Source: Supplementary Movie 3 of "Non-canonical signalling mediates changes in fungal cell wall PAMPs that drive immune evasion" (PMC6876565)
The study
The authors grow the fungus Candida albicans under different host-like conditions, measure how much β-glucan is exposed on its cell surface, and test how innate immune cells respond to the fungus.

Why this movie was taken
It is one of the time-lapse films of mouse bone marrow-derived macrophages mixed with wild-type C. albicans (SC5314) yeast, 3 yeast per macrophage. The yeast were grown in low-iron medium, then killed by fixation with thimerosal and washed before mixing; the macrophages were not iron-starved. Companion films use iron-replete yeast. The supplement heading says iron limited, but its next sentence says iron replete, probably a copying slip. Single greyscale transmitted-light panel with no fluorescent marker, from a spinning disk microscope; black side bars are padding. One image per minute over the first two hours, 121 frames. No clock or scale bar is printed.

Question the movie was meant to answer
How do the macrophages interact with these yeast over time, how many macrophages take up yeast, and how many yeast does each take up?

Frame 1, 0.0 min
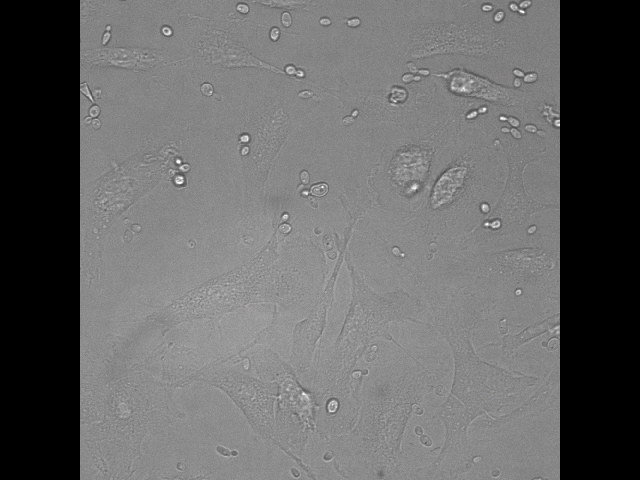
Bone marrow-derived macrophages are meeting killed *Candida albicans* yeast, and most of the yeast still look free. The macrophages are the large, thin, granular cells, many of them drawn out into long processes. A few are thicker and more compact, including one with a fine process reaching toward a yeast cluster. The yeast are the small refractile ovals, many paired with a bud. Because thimerosal has killed them, those buds are frozen stages of past growth. The yeast cannot divide, form hyphae or move themselves, so sustained, directed displacement should come from macrophages, apart from drift and settling.

In other work, macrophages recognise fungal wall β-glucan through Dectin-1 and mannans through other receptors; actin then drives a phagocytic cup around the particle, which is sealed into a phagosome. Fixation preserves the wall largely as low-iron growth left it, so the experiment asks whether that surface affects uptake by macrophages that are not themselves iron-starved.

At this moment, several yeast lie at macrophage margins or process tips, such as the group beside a ruffled edge, and a few overlap thinly spread cells. Transmitted light alone cannot show whether these are bound, engulfed or merely lying above or below, so they provide a baseline rather than an uptake count.

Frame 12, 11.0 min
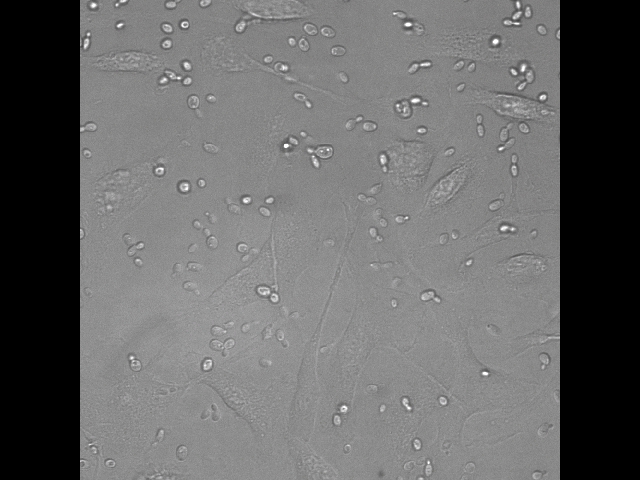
Yeast are settling onto the macrophages faster than the macrophages are clearing them. Many more ovals now lie in the field, and since killed yeast cannot divide, sedimentation and drift explain the rise. Most still change position between frames, so they are not held.

The left-hand macrophage makes the first uptake attempt. A budded yeast lies at its ruffled edge at 0 min; folds cover that spot at 1 to 2 min, the yeast is then no longer there, and a ringed body sits inside the margin at 3 to 5 min before fading. Fluid-filled vacuoles left by ruffling could look similar, so this is only a candidate.

Other contacts stay outside. From about 4 min, two yeast move along the process of a central, triangular macrophage until about 9 min, then stop, probably receptor-bound and drawn by actin-driven transport or retraction. A budded yeast touches the rounded macrophage bud-first from about 7 min and lies along its margin by 11 min.

The compact macrophage, which I described as reaching toward yeast, has instead crawled away from that cluster, so its fine process was probably a retracting tail.

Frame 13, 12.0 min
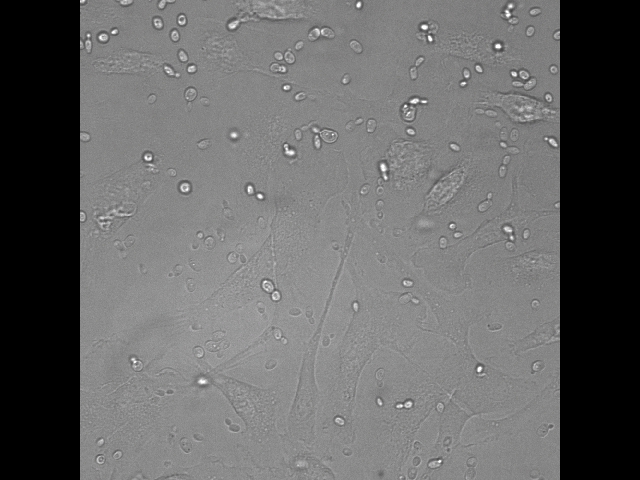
The macrophages are keeping a small set of yeast while the loose ones continue to move past. The pair on the central triangular macrophage has barely moved while unattached neighbours have rearranged, which strengthens the case for adhesion. The budded yeast also remains against the rounded macrophage's edge. It is still bright and outlined, so the possible phagocytic cup has not visibly progressed to uptake.

The macrophages' own membranes are active. In the macrophage at the left, bright folds have appeared over the granular body, probably actin-driven ruffles, but no yeast is clearly enclosed by them. The long process near the centre now has a thicker, vesicle-containing stretch below a faint fan of membrane, consistent with remodelling at its end. A slight focus change may exaggerate the fan.

At the lower left, a bright yeast-like body now sits where a macrophage's processes converge. It may be the yeast seen just above a minute earlier, but one step cannot distinguish capture from drift.

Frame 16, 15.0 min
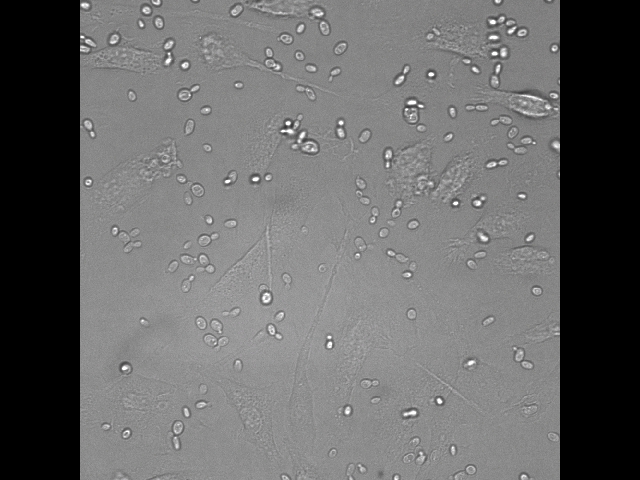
The macrophages are moving from simple contact to active membrane handling of yeast. The clearest case is the left-hand macrophage. It has lost its earlier folds and now ruffles at its opposite end, where a round yeast sits at the tip at 12 to 14 min; by 15 min that yeast is no longer at the tip and a ringed body of about the same size lies among the folds. Actin-driven membrane closing over the yeast would fit, though a vacuole in the ruffle could look alike.

The rounded macrophage gives a second candidate. A yeast lies between it and its spindle-shaped neighbour at 13 min, reaches its margin by 14 min, and by 15 min has been replaced by a folded, refractile patch over that margin; sealing is not shown. The budded yeast on the same cell's opposite edge stays sharply outlined, so contact does not commit every yeast to rapid engulfment.

Another macrophage, at the right, shows a fringed edge, and its bright yeast shifts steadily that way, consistent with attachment. The pair on the triangular macrophage pivoted and cannot be followed securely through 14 min, weakening my claim of firm adhesion. Thinner processes faded partly because focus shifted.

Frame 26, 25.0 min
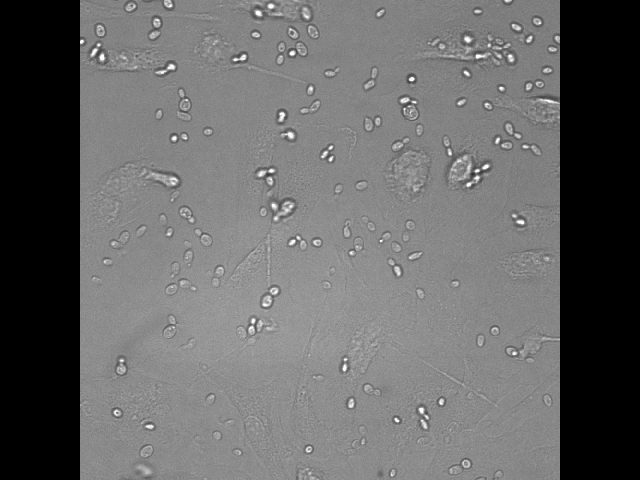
Several macrophages are now gathering yeast rather than just touching them. The spindle-shaped macrophage beside the rounded one was flat at 15 min; from 20 min it shortens and thickens as budded yeast collect along one side, and by 25 min it is compact and refractile with several pressed there. Adhesion coupled to actomyosin contraction probably drives this. The yeast still protrude, so they look bound rather than clearly inside.

The left-hand macrophage handles yeast most actively. Two bright yeast lie at its margin at 22 to 23 min beside a fresh ruffle; at 24 min a bright, folded body lies within its outline, and at 25 min a thick refractile projection with a rounded tip stands there. Membrane wrapped around a yeast would explain both, though sealing is not shown.

Farther away, a budded yeast clump travels toward the triangular macrophage's apex until about 23 min, then stops while loose neighbours scatter, so a macrophage is probably hauling it. The fringed macrophage's yeast likewise moves inward.

My uptake candidate on the rounded macrophage is weaker: its patch became a bright yeast-like body at the margin by 18 min, then vanished by 20 min, through either internalisation or release.

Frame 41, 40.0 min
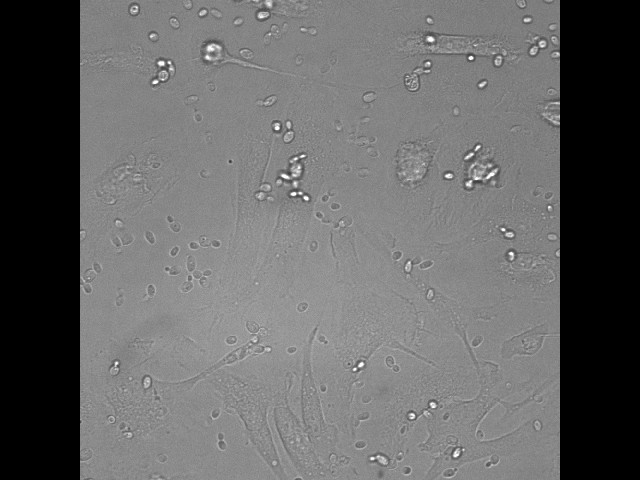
The macrophages are now holding yeast, and a few are probably internalising them. In the upper left, a flat macrophage with two yeast at its margin contracts from 28 min; by 40 min it is a compact, refractile body trailing a long process, and those yeast no longer stand out separately. Actomyosin contraction during uptake would fit, though yeast lying on top of the cell could look similar.

Other candidates keep a slender shape. A process below the rounded macrophage bulges around one yeast that barely moves from 28 to 40 min. At the lower left, oval profiles now line up within a thin macrophage's thickened end, where yeast had gathered, suggesting several in one cell, though vacuoles remain possible.

The compact, formerly spindle-shaped macrophage becomes lumpy by 38 min, but yeast still project from it. The rounded macrophage's upper-edge yeast is gone by 35 min without visible wrapping, so release is plausible. The central clump's stop was only a pause: it moves on, away from the triangular macrophage, with more yeast around it.

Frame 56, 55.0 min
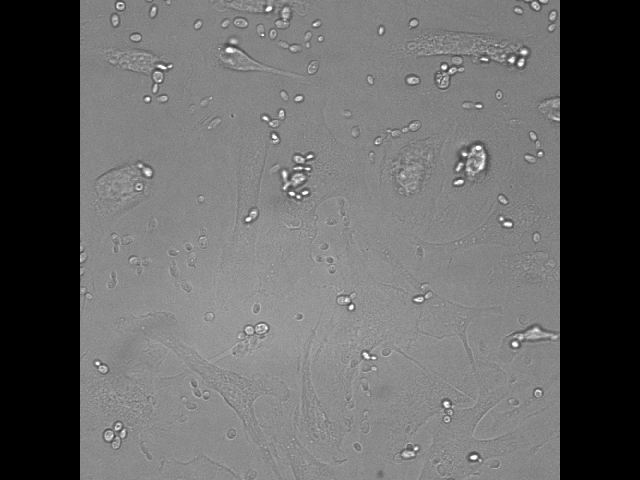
Macrophages keep binding yeast on their surfaces, but the better signs of ingestion are inside thin, spread cells. In a broad macrophage at the lower right, faint yeast-sized ovals collect beside the nucleus, from one or two at 42 min to three or so by 54 min. They lack the bright halo of loose yeast, as expected for particles surrounded by cytoplasm, though yeast under the cell could look similar. In other work, macrophages carry large phagosomes persistently to the nucleus [PMC5719076].

The formerly spindle-shaped macrophage shows no such progress. Yeast line its upper side at 48 to 50 min, then swing to its flank, where about four still project at 54 to 55 min despite its smoother outline.

The left-hand macrophage thickens, with a persistent ringed body inside, possibly a yeast in a phagosome or a vacuole, and a budded yeast binds its margin at 51 min. The long macrophage at the upper right retains several yeast at one end, still outside.

Contraction alone is poor evidence of uptake: the upper-left macrophage partly respreads with yeast visible again at its edge from 42 min, and a flat macrophage at the right shrinks before any yeast is clearly attached. The central clump moves away and back, weakening my hauling explanation.

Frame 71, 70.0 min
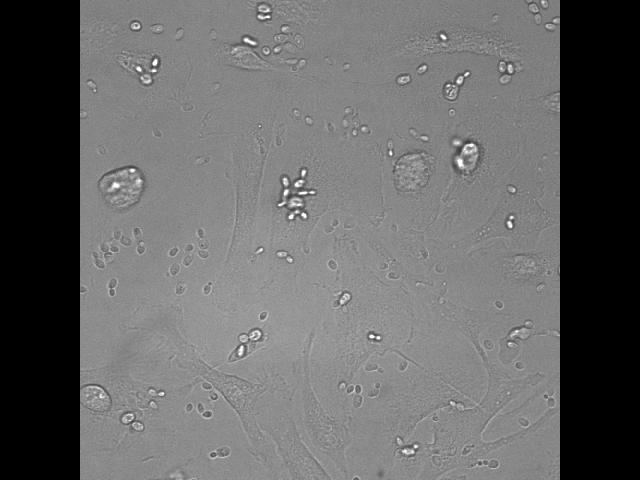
The left-hand macrophage now gives the clearest capture sequence so far. The budded yeast at its margin crosses inward at 57 to 60 min, 6 to 9 min after it attached; the cell then draws in its edges and by 65 min is a compact, rounded body, with bright bodies inside its outline and no yeast projecting at 70 min. Actin-driven engulfment followed by cortical contraction would fit this order, and in other work a macrophage line engulfed bound *C. albicans* in about 4 to 7 min [PMC3305454]. A yeast lying on top is not excluded.

The lower-right spread macrophage keeps its faint ovals near the nucleus, and a budded yeast moves in toward them from 66 min.

Elsewhere, binding outlasts ingestion. On the small spindle-shaped cell at the lower left, a bright yeast slides from the side at 68 min to lie across the body at 70 min, as refractile as the two at the tip, so it is probably riding on the surface. The bright, compact macrophage keeps yeast protruding until 68 min, and the central cluster loosens and regroups with its yeast still outside. Its granular neighbour contracts at 60 min, respreads by 68 min and contracts again without obvious uptake, so shape cycling need not signal phagocytosis. The long upper-right macrophage exchanges the yeast at its end, so contact there is probably reversible.

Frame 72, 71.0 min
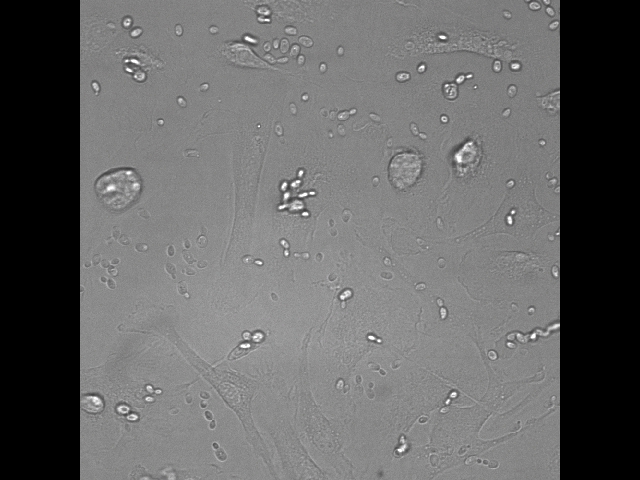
Macrophages keep a few yeast in place while loose ones reshuffle within the minute, so adhesion, not new engulfment, dominates this step. The central cluster largely preserves its arrangement, although its lower edge changes. A faint membrane fringe shows beside it, so a thin macrophage probably tethers these yeast, which still stand outside any clear cell outline. The small spindle-shaped cell also keeps its three bright yeast, but one has already shifted along the body toward the tip, which suits a particle carried on the surface better than one enclosed.

The fastest change is in a small macrophage at the right edge: its compact body and thin skirt become a narrow, beaded strand, with yeast still clustered at one end. It had already taken this wavy, strand-like form for much of the last ten minutes, so the change is fast and reversible. The cell is probably stretched between attachments; one step cannot show whether any beads are ingested yeast.

The bright, compact macrophage loses a blurred, yeast-like body from its edge and now has a granular fringe; release and uptake both remain possible. The left-hand macrophage stays rounded with bright bodies inside, leaving its uptake case intact but unproven.

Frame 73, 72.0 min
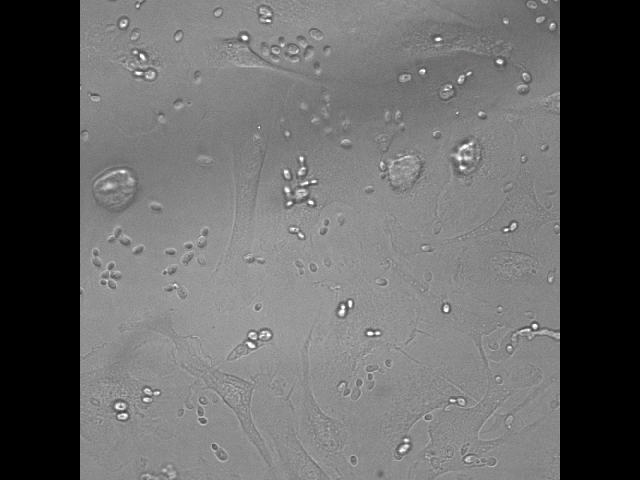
Macrophages are changing shape within a minute while most yeast stay outside them. The granular neighbour of the bright, compact macrophage relaxes from a smooth, rounded outline into a flatter one with a ragged fringe, probably actin-driven respreading. A budded yeast now sits at that margin, beside a small membrane-like structure, but its arrival by drift is as likely as capture.

The lower-left macrophage throws wavy folds along the process facing away from its body, consistent with ruffling, with no yeast clearly caught in them. At the right edge, the beaded strand has smoothed into a branched ribbon, so the beads were probably membrane or cytoplasmic bulges rather than ingested yeast.

The central cluster shifts and loosens slightly but keeps its pattern, supporting a tether. In the left-hand macrophage, the bright bodies now look like streaks, but a shadow crossing the field lowers contrast at this moment, so the change says little about whether they are yeast, folds or vacuoles.

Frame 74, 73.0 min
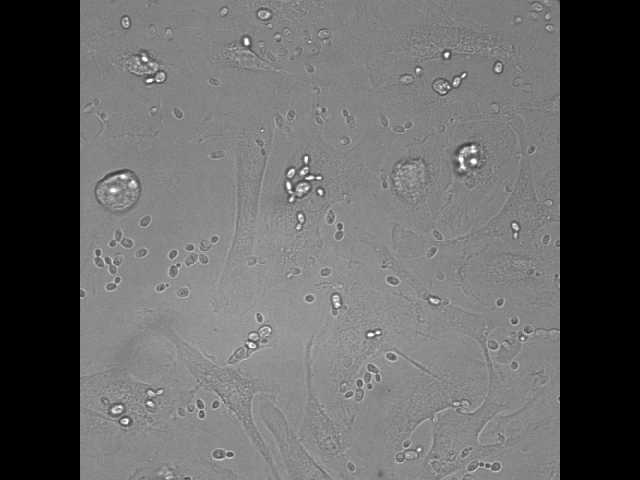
The macrophages are holding the same yeast while loose ones reshuffle, and no new engulfment is evident. A focal shift shows more of the thin cells: granular cytoplasm and a faint rounded outline, perhaps a nucleus, now lie just below the central cluster. A spread macrophage probably underlies and tethers these yeast, although one at the cluster's lower edge has moved slightly outward.

The granular neighbour continues to flatten. Its remaining upper fold has gone, and its surface is evenly textured with a ragged rim, as expected if cortical tension is easing while actin pushes the edge outward. The budded yeast beside it stays outside, so contact has not become capture. The lower-left macrophage's wavy folds have also disappeared, consistent with short-lived ruffles, though focus may contribute.

In the left-hand macrophage, discrete bright bodies stand out again within the smooth outline as the shadow clears. Phagosomes containing yeast remain plausible, but vacuoles are not excluded.

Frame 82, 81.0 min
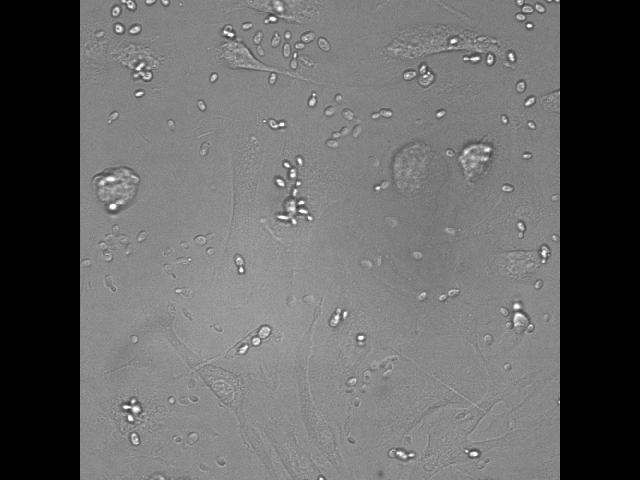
Thin macrophages are now taking up yeast at their margins while a small contractile cell changes shape fastest. On the spread macrophage at the lower right, yeast lie at the upper edge at 75 min, bright irregular folds cover them at 78 min, and by 81 min oval profiles without halos lie just inside that edge. Ruffling over bound yeast followed by closure fits this order, though sealing is not shown. About four faint ovals also sit by its nucleus at 75 to 78 min.

At the right edge, the ribbon-like macrophage shortens into an oval body by 77 min, stretches and bends until 80 min, then rounds up by 81 min. Its yeast still protrude, so they probably served as an attachment point while actomyosin pulled the body in.

In the lower-left corner, separate yeast over a thinly spread macrophage converge into a tight rosette by about 78 min, suggesting transport toward the cell's centre. The central cluster instead moves and stretches out from 78 min.

The small spindle cell shows three bright yeast in line, but one hangs at the edge of its outline at 79 to 81 min, so they are probably on its surface. In the left-hand macrophage, an internal bright body slides outward from 74 min and bulges the lower margin from 78 min.

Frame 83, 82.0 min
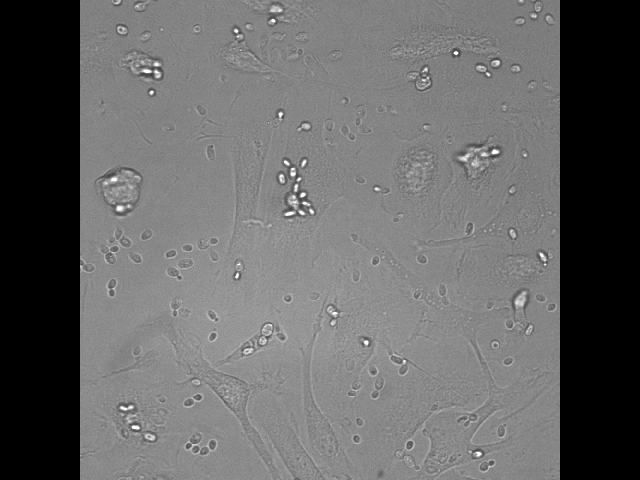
The macrophages keep or lose yeast cell by cell. The small spindle-shaped macrophage binds firmly: its three bright yeast stay in line while nearly all loose neighbours rearrange. They are still strongly refractile and the lowest reaches the edge of the cell outline, so adhesion to the surface is a better reading than enclosure.

The right-edge macrophage pulls its bright body away from two or three yeast, leaving a short stalk still reaching them. The yeast probably anchor one end while the cortex contracts, so its rounding was not a step toward engulfment. The bright, compact macrophage grows pointed projections with bright bodies along its upper side, either ruffles or bound yeast.

The lower-left rosette has spread apart, weakening my suggestion of transport toward the cell's centre; reversible movement over the membrane fits better. In the same spread cell, a faint dark oval without a halo now shows in the granular cytoplasm, and it may be an ingested yeast revealed by the new focus. The central cluster keeps its pattern, supporting a tether. Thin, vesicle-filled processes now visible to its right were mostly revealed by focus, not newly extended.

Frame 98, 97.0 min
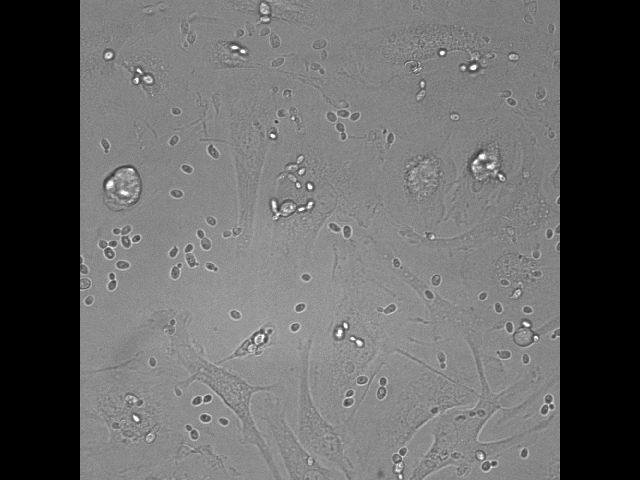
Thin, spread macrophages now hold several yeast that look internal, while larger contractile movements again end without clear uptake. At the lower right, three ovals in a row stay just inside the macrophage's upper edge from 84 to 97 min, with about four more beside its nucleus. In the lower-left corner, a few faint ovals now lie in the granular centre below brighter yeast that still ride on top. Their low contrast and missing halos suggest phagosomes, though sealing is not visible.

In the slender, vesicle-filled process below the granular neighbour, a yeast that arrives at about 83 min settles into line by 87 min and stays through 97 min, within the process's outline. Another remains at the tip of a nearby process from 90 min.

The right-edge macrophage respreads by 87 to 90 min, then rounds into a smooth sphere by 97 min with yeast still outside it. On the triangular macrophage near the top, two bright yeast-like bodies move from the margin to over the cell body, so they are either engulfed or on its upper surface.

The spindle cell's bright yeast change order from 84 min, as expected for surface cargo. The left-hand macrophage draws its bulging body back in by 85 min. The central cluster splits into two groups, so my single-tether explanation was too simple.

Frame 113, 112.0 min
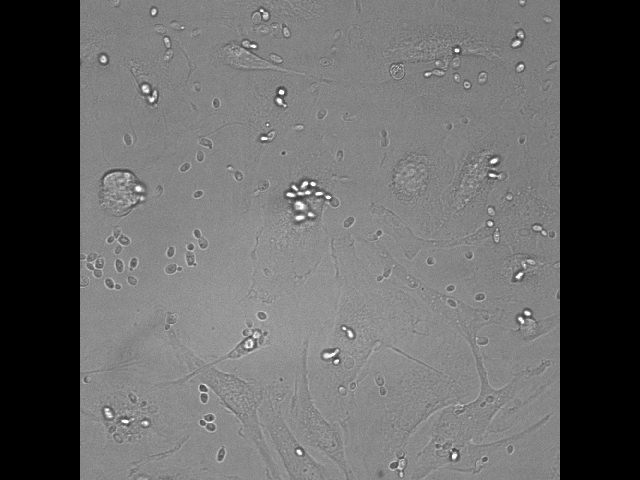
A thin, widely spread macrophage is gathering its yeast: the two central groups converge by 102 min and stay packed as about a dozen yeast through 112 min, while loose neighbours scatter. Faint ruffled margins now flank them. Retrograde membrane and actin flow under one cell could collect bound yeast this way, so the split I described was temporary and does not rule out a single tethering cell. These yeast are clustered, not demonstrably eaten.

Uptake looks further advanced in other thin cells. The spread macrophage in the lower-left corner shows at least four faint, halo-free ovals that keep their places in its cytoplasm from 100 to 112 min, and the lower-right one keeps its group by the nucleus. In the slender process, a yeast moves along within the outline, as a transported phagosome would.

Other macrophages keep yeast outside. The bright, compact one flattens in steps, leaving yeast along one edge. The right-edge sphere shows a bright internal-looking body at 102 to 104 min, but by 112 min two yeast sit at its margin. On the triangular cell near the top, the overlying yeast return to the edge, so they were probably surface-bound. A new budded yeast attaches to the left-hand macrophage by 105 min and still protrudes at 112 min. The spindle cell carries one bright yeast over its body and others at its end.

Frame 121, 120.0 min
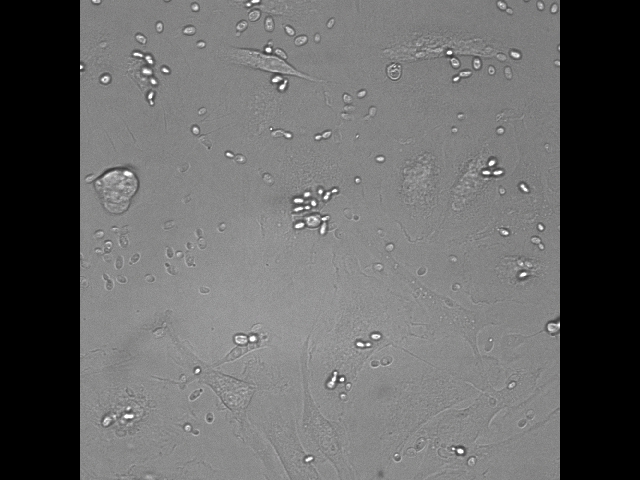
Macrophages finish the two hours still binding new yeast, with ingestion likely in several thin cells and in the left-hand macrophage. There, bright bodies protrude from the margin at 112 min, then by 115 to 116 min the outline is smooth with a bright body inside, which shifts beneath the upper edge by 119 min. Cup closure and cortical tightening would explain this, about ten minutes after attachment, though sealing remains unproven and the body could overlie the cell.

The lower-left corner macrophage still shows faint ovals around brighter yeast on top of it, and the lower-right one keeps its group of ovals by the nucleus, so these bodies are stable rather than passing overlaps.

The macrophage nearest the upper-left corner gains a chain of about five yeast by 117 min and largely keeps it, so it is probably still binding new particles. Two yeast also reach the underside of the triangular macrophage's process by 117 min. The central cluster stays together but loosens, still without visible engulfment.

The spindle cell's bright yeast now sits at its upper edge beside another, clear of the body, which supports surface carriage. Binding is widespread and uptake uneven; this movie alone cannot give a secure yeast-per-macrophage count.

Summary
Macrophages must bind a particle and then draw membrane around it to engulf it. In other work, receptors such as Dectin-1 recognise fungal wall sugars and actin drives the engulfing cup. Here the yeast are dead, so they cannot grow or crawl; settling and drift raised their number in view by 11 to 25 min. Macrophages ruffled over yeast from the first minutes, and many contacts were reversible. Between 20 and 40 min, several cells shortened and thickened with yeast at their margins, probably through actomyosin contraction, yet most of those yeast stayed outside. Thin, spread cells did more: faint, halo-free ovals of yeast size collected in them from about 33 min and lasted for tens of minutes. The left-hand macrophage bound a budded yeast at 51 min, drew it inward by 60 min and rounded up by 65 min; a second followed at 105 to 115 min. A central clump of about a dozen yeast stayed on a thin cell without visible engulfment.

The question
The movie answers this partly. Macrophages touch, hold, gather and release yeast, and many change shape without clear ingestion. I found five cells with probable uptake: the lower-right spread macrophage (about four ovals by its nucleus from 75 min, plus three inside its upper edge from 84 min), the lower-left corner macrophage (at least four by 112 min), the left-hand macrophage (one or two), the slender process (one) and the small spindle cell (two or three faint ovals, 33 to 63 min). These are estimates, not a secure count, because transmitted light cannot prove sealing and yeast beneath a cell could look alike. In the same type of assay, yeast that masked β-glucan in low oxygen were eaten by fewer macrophages [PMC6222127]; one movie cannot show whether low-iron growth does this.

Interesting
First, yeast associated with cells come in two forms: strongly refractile ones that slide and reorder, and faint ovals that keep their place. The first are probably on the upper surface and the second in phagosomes. The central clump is entirely of the first kind, built around what looks like a large budded yeast present at 0 min. I am fairly sure of the two forms, less sure of sealing. An outside-only fungal stain and a membrane dye would test it.

Second, some macrophages contract and respread repeatedly without obvious uptake, including the granular neighbour (60 to 73 min) and the right-edge cell (71 to 97 min). Contraction may be ordinary motility or a response to contact. I am confident of the cycling. Yeast-free controls, myosin inhibition and an actin reporter would test this.

Third, compact, granular cells and very thin, long-processed cells coexist from 0 min, and most of the probable uptake is in the thin ones. They could be different macrophage states or different cell types. The difference in shape is clear; cell identity is a guess. Staining for F4/80, CD11b and Dectin-1 after filming, with uptake scored per cell, would test it.

